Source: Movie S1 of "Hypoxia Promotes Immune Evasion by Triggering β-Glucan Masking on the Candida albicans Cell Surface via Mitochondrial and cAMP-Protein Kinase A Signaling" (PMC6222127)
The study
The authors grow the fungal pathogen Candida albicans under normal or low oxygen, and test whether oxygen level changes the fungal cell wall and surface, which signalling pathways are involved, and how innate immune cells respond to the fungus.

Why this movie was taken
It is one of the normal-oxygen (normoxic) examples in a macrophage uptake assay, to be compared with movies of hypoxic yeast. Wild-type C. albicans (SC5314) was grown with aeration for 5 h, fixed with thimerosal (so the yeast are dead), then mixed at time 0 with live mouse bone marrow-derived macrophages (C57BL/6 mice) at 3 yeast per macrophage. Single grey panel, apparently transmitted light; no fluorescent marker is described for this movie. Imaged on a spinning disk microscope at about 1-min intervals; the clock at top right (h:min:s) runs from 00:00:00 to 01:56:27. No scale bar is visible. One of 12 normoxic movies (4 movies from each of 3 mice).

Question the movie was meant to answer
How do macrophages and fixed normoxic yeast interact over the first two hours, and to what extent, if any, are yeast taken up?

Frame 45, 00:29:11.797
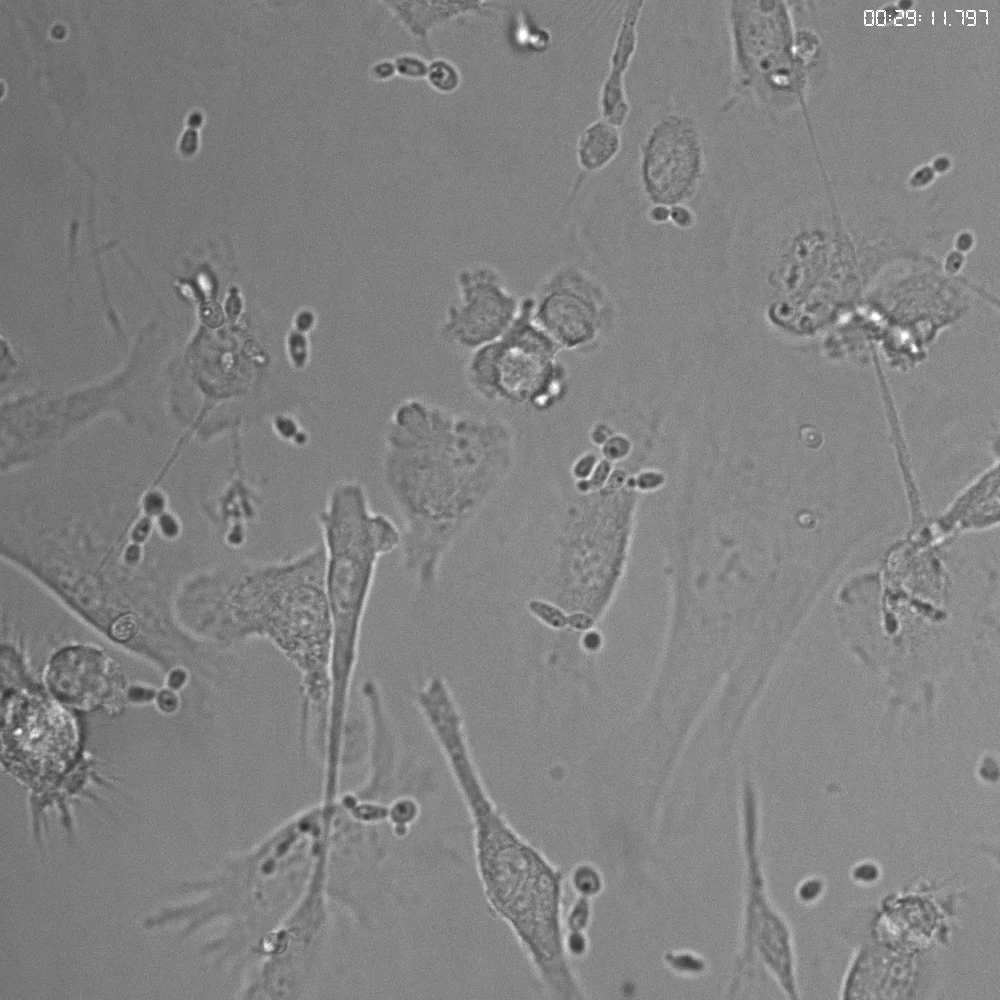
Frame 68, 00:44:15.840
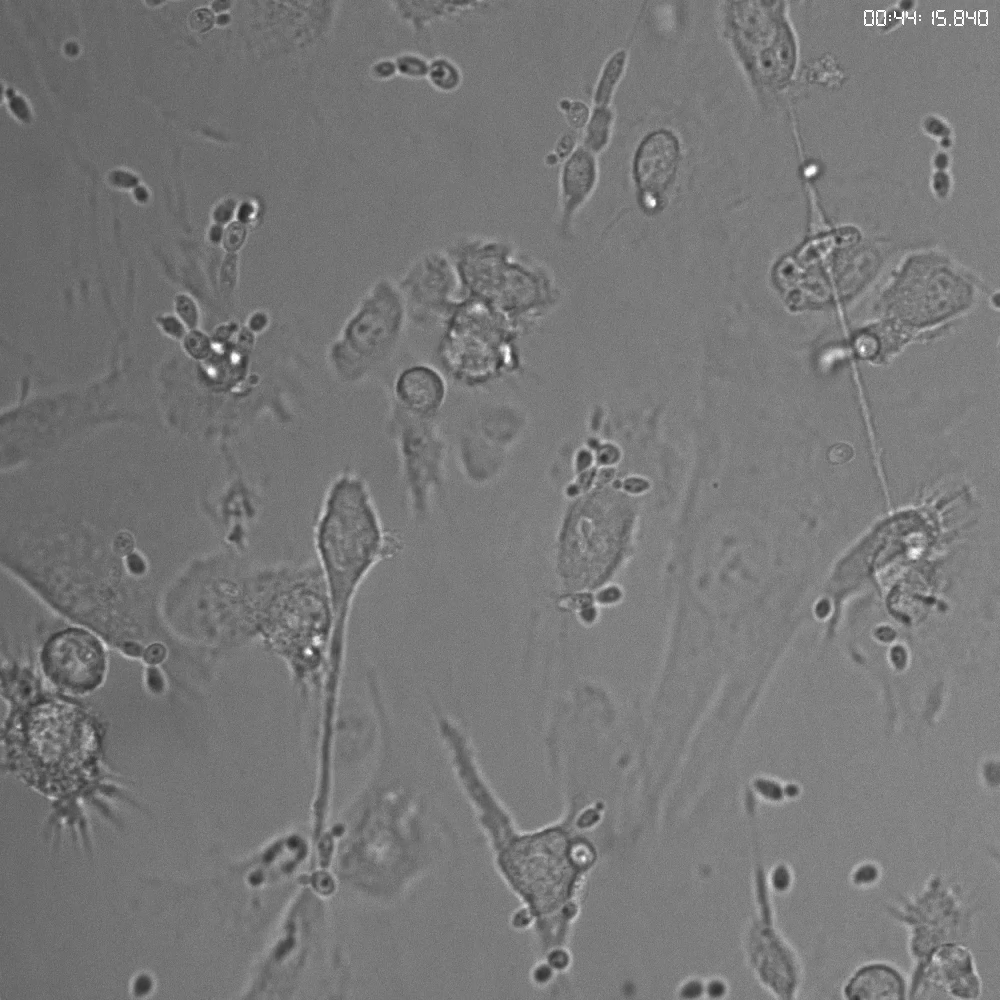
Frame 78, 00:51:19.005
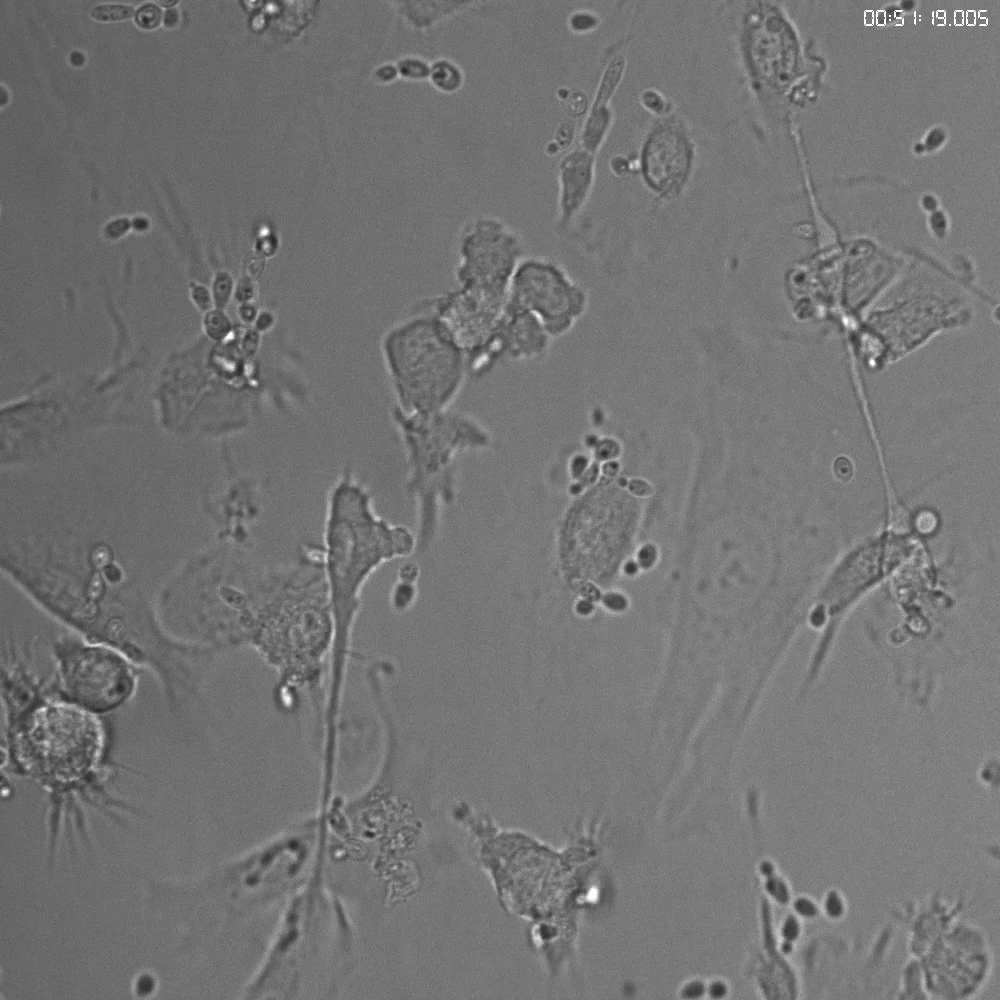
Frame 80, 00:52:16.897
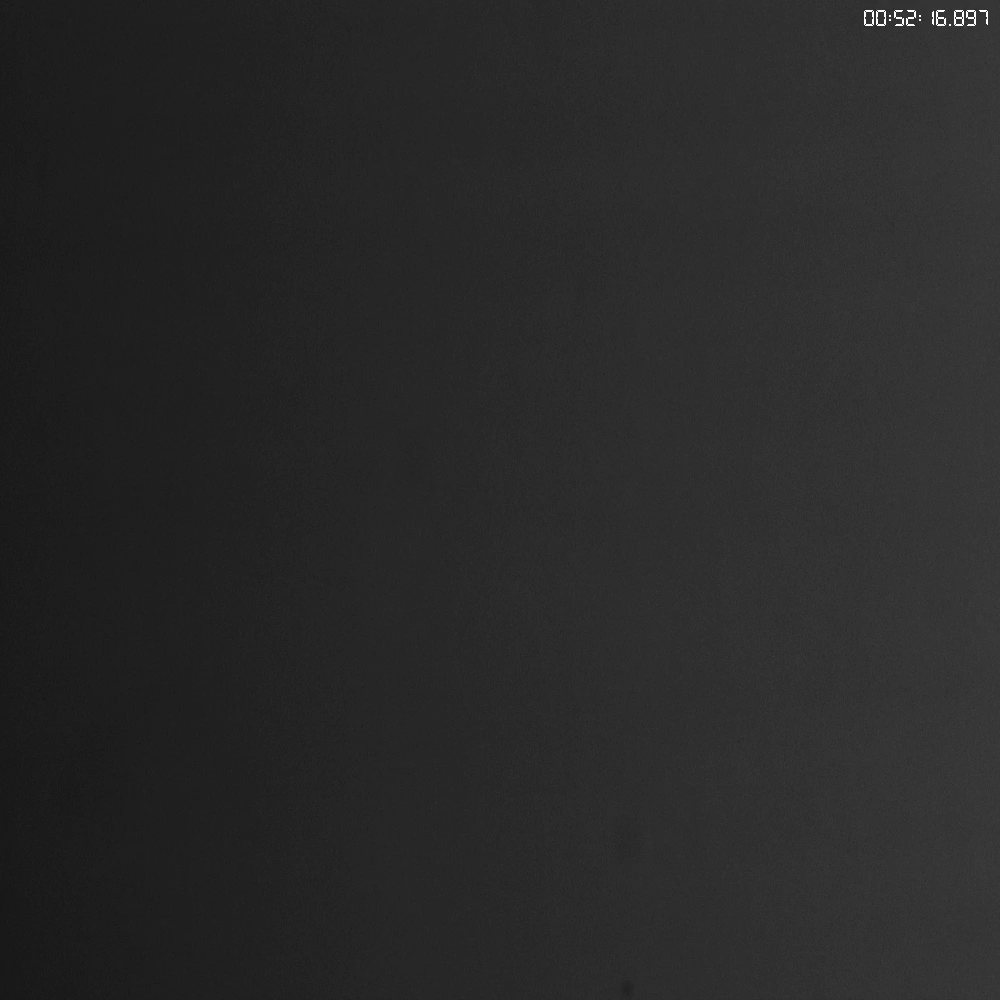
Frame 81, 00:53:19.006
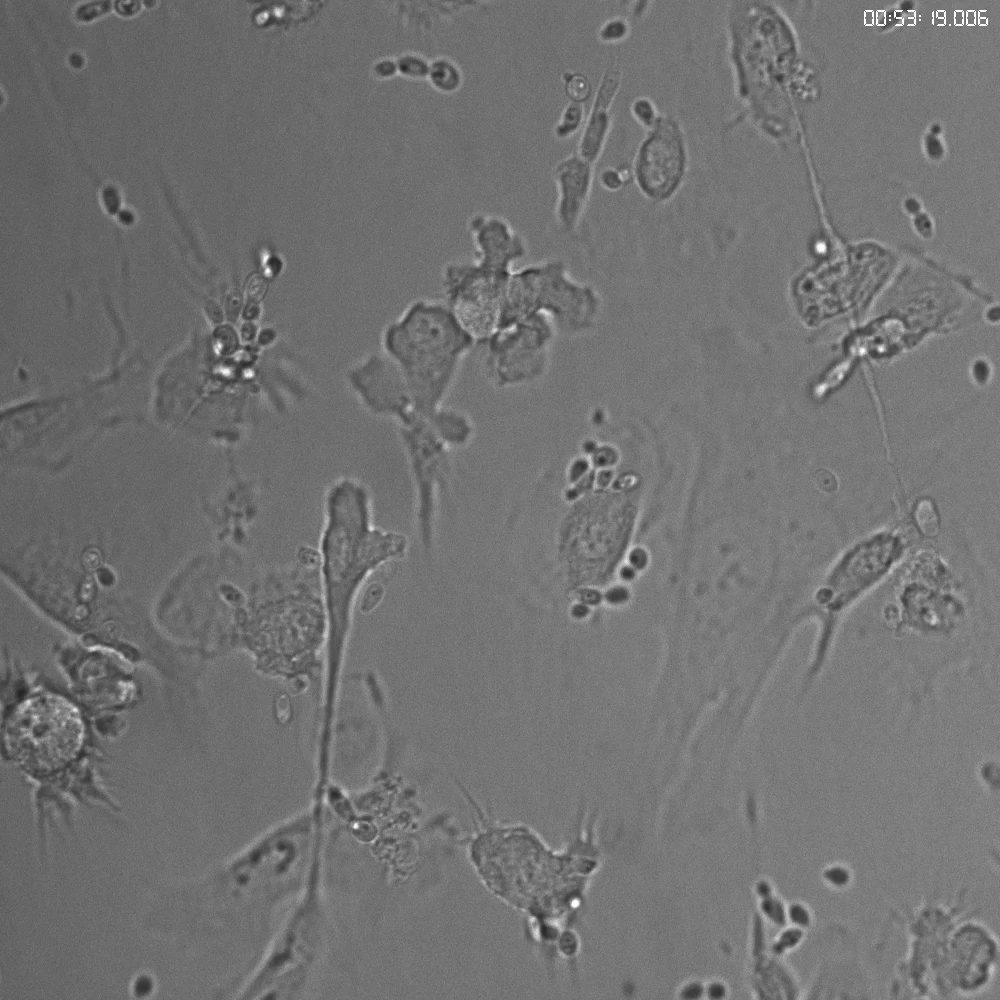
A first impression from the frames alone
Yeast and yeast chains are held mostly end-on, projecting radially from the macrophages. Seen: bound ovals and mother-bud chains often stick out like petals, attached through one end yeast or pole, and many stay outside for more than an hour. A few lie along the margin, so the pattern is not absolute. Established knowledge: mannan masks beta-glucan over much of the wall, and bud or birth scars can expose it. Inference: grip may be limited to small exposed polar patches, enough to anchor a yeast but too small for a cup to zipper along a normoxic, masked wall. This would link wall masking to stalled uptake. Chain shape or crowding alone could also give radial packing.

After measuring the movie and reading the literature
Bound yeast are not mostly held end-on
Some dead Candida yeast do hang from macrophages by one end for over an hour, but only 4 to 9 of 22 measured yeast were clearly end-on at first sight, which is what chance would give, and several swung between end-on and flat.

The first reader saw yeast standing out from macrophages like petals and proposed that the cells grip small exposed patches at the poles, too small for uptake to proceed. The tests that matter most for that cause, glucan and scar staining and unmasked yeast, cannot be run on these movies. The test that can be run, the attachment angle, came out against the claim.

I measured 22 edge-resolved bound yeast in the two normoxic movies, one value each. Against fitted outlines the mean is 38 degrees, and against edges re-read locally 46; chance gives 45 and end-on 90. Only 4 to 9 of 22 are steeper than 60 degrees, depending on how edges are drawn. Simulated end-on yeast with the same click error give 69, and free yeast in the same movie give 43. The local edges raise the first movie to about 50, still not distinguishable from chance. Eight hypoxic yeast show no excess. One crowded rosette does lean radial (58 and 64 degrees). Marking was not blind.

Petals are nevertheless real. I followed three lasting about an hour or more: a mother crowned with two daughters, a budded yeast on the central cell, and a three-cell chain on the triangular cell. The chain lies flat, stands out, lies flat again and swings outward, covering about 200 degrees while its small end stays in one area. Five of 13 yeast measured repeatedly changed between flat and end-on. One flexible point of attachment would allow this; that attachment is inferred, not seen.

The proposed cause also reverses the comparison. Normoxic yeast here have a thicker outer wall yet expose more glucan and are ingested more. Exposed glucan in the one pictured pair is at the neck and on the mother, whereas the smaller cell faced inward in 8 of 10 unequal yeast in this movie. That bias is not significant and weakens to 9 of 13 with the second movie.

The source paper scores uptake only. Grip sites were answered later with the same strain, fixation and macrophage type: first binding was most frequent at mother scars and septa (PMC9765427). For hyphal cells, any contact angle occurred and the first end was random (PMC3305454).

What remains is a weak lead: a daughter-first hold that pauses at the neck. Its best example fades into the cell edge but is clear again minutes later.

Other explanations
1. Grip limited to exposed beta-glucan at scars and septa. Needs a stain, which cannot be run here. For: PMC9765427 reports first binding most often at distal mother scars and septal junctions; Fig 2A shows Fc-dectin-1 at the neck and a patch on the round mother (one pictured pair). Against: there is no end-on rule to explain; in S1 the smaller cell is usually the inward one (8 of 10), not the mother; normoxic yeast are the MORE exposed (4819 vs 2322) and better ingested group, although their outer wall is thicker (Fig 1C). It may still set contact sites. As cause of this pattern: about 10%.
2. Crowding and chain shape. For: the only radial lean is in the packed rosette, where daughters branch outward from one mother. Against: isolated chains also stick out. About 60% for the rosette alone.
3. Uptake pausing at the neck. For: the chain's small end fades into the cell edge at frames 113-120 and looks sheathed at 156-176. Against: it is clear again at frames 122-123, and focus change looks the same. About 15%, one yeast.
4. Side-on yeast ingested, leaving end-on ones. Against: no end-on excess remains, and hyphal cells are taken up faster end-on. About 5%.

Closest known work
PMC9765427 (passages opened), nearest: SC5314, 5 h growth, thimerosal-fixed, BMDMs, 3 yeast per macrophage. First binding most frequent at distal mother scars and septal junctions, less at the side wall (n=48 events glucose, 52 glucose plus lactate). Same: contact-site idea. Differs: no axis angle, no hour-long swinging chains. 
PMC3305454 (passages opened): contact angle of hyphal C. albicans on J774.1 macrophages; any orientation, end met random, end-on faster. Differs: live hyphal cells. 
Abstract openings only, not opened: PMC10214445 (dumbbells wrapped by vesicles), PMC8053999 (folding of hyphae) and PMC3430864 (partial engulfment of hyphae). 
Left as new: the long swinging of a few budded yeast held by the small end, unproven.

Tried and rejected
Per-frame statistics: rejected, one yeast supplies many frames. Ellipse edges alone: they understate radial angles in S1 (39.9 vs 49.9 by local edges), so both are given; neither exceeds chance. Small-end-first bias: not significant, weaker with S2. Rosette order: one cluster, p=0.10 and 0.03. Normoxia-specific effect: only 3 unequal hypoxic yeast, no comparison possible. Swallowed small end: it reappears. Could not be run: glucan or scar staining, membrane marker, glucan-unmasked yeast, blind scoring of all 24 movies. Searches for neck-stalled uptake found no direct match.

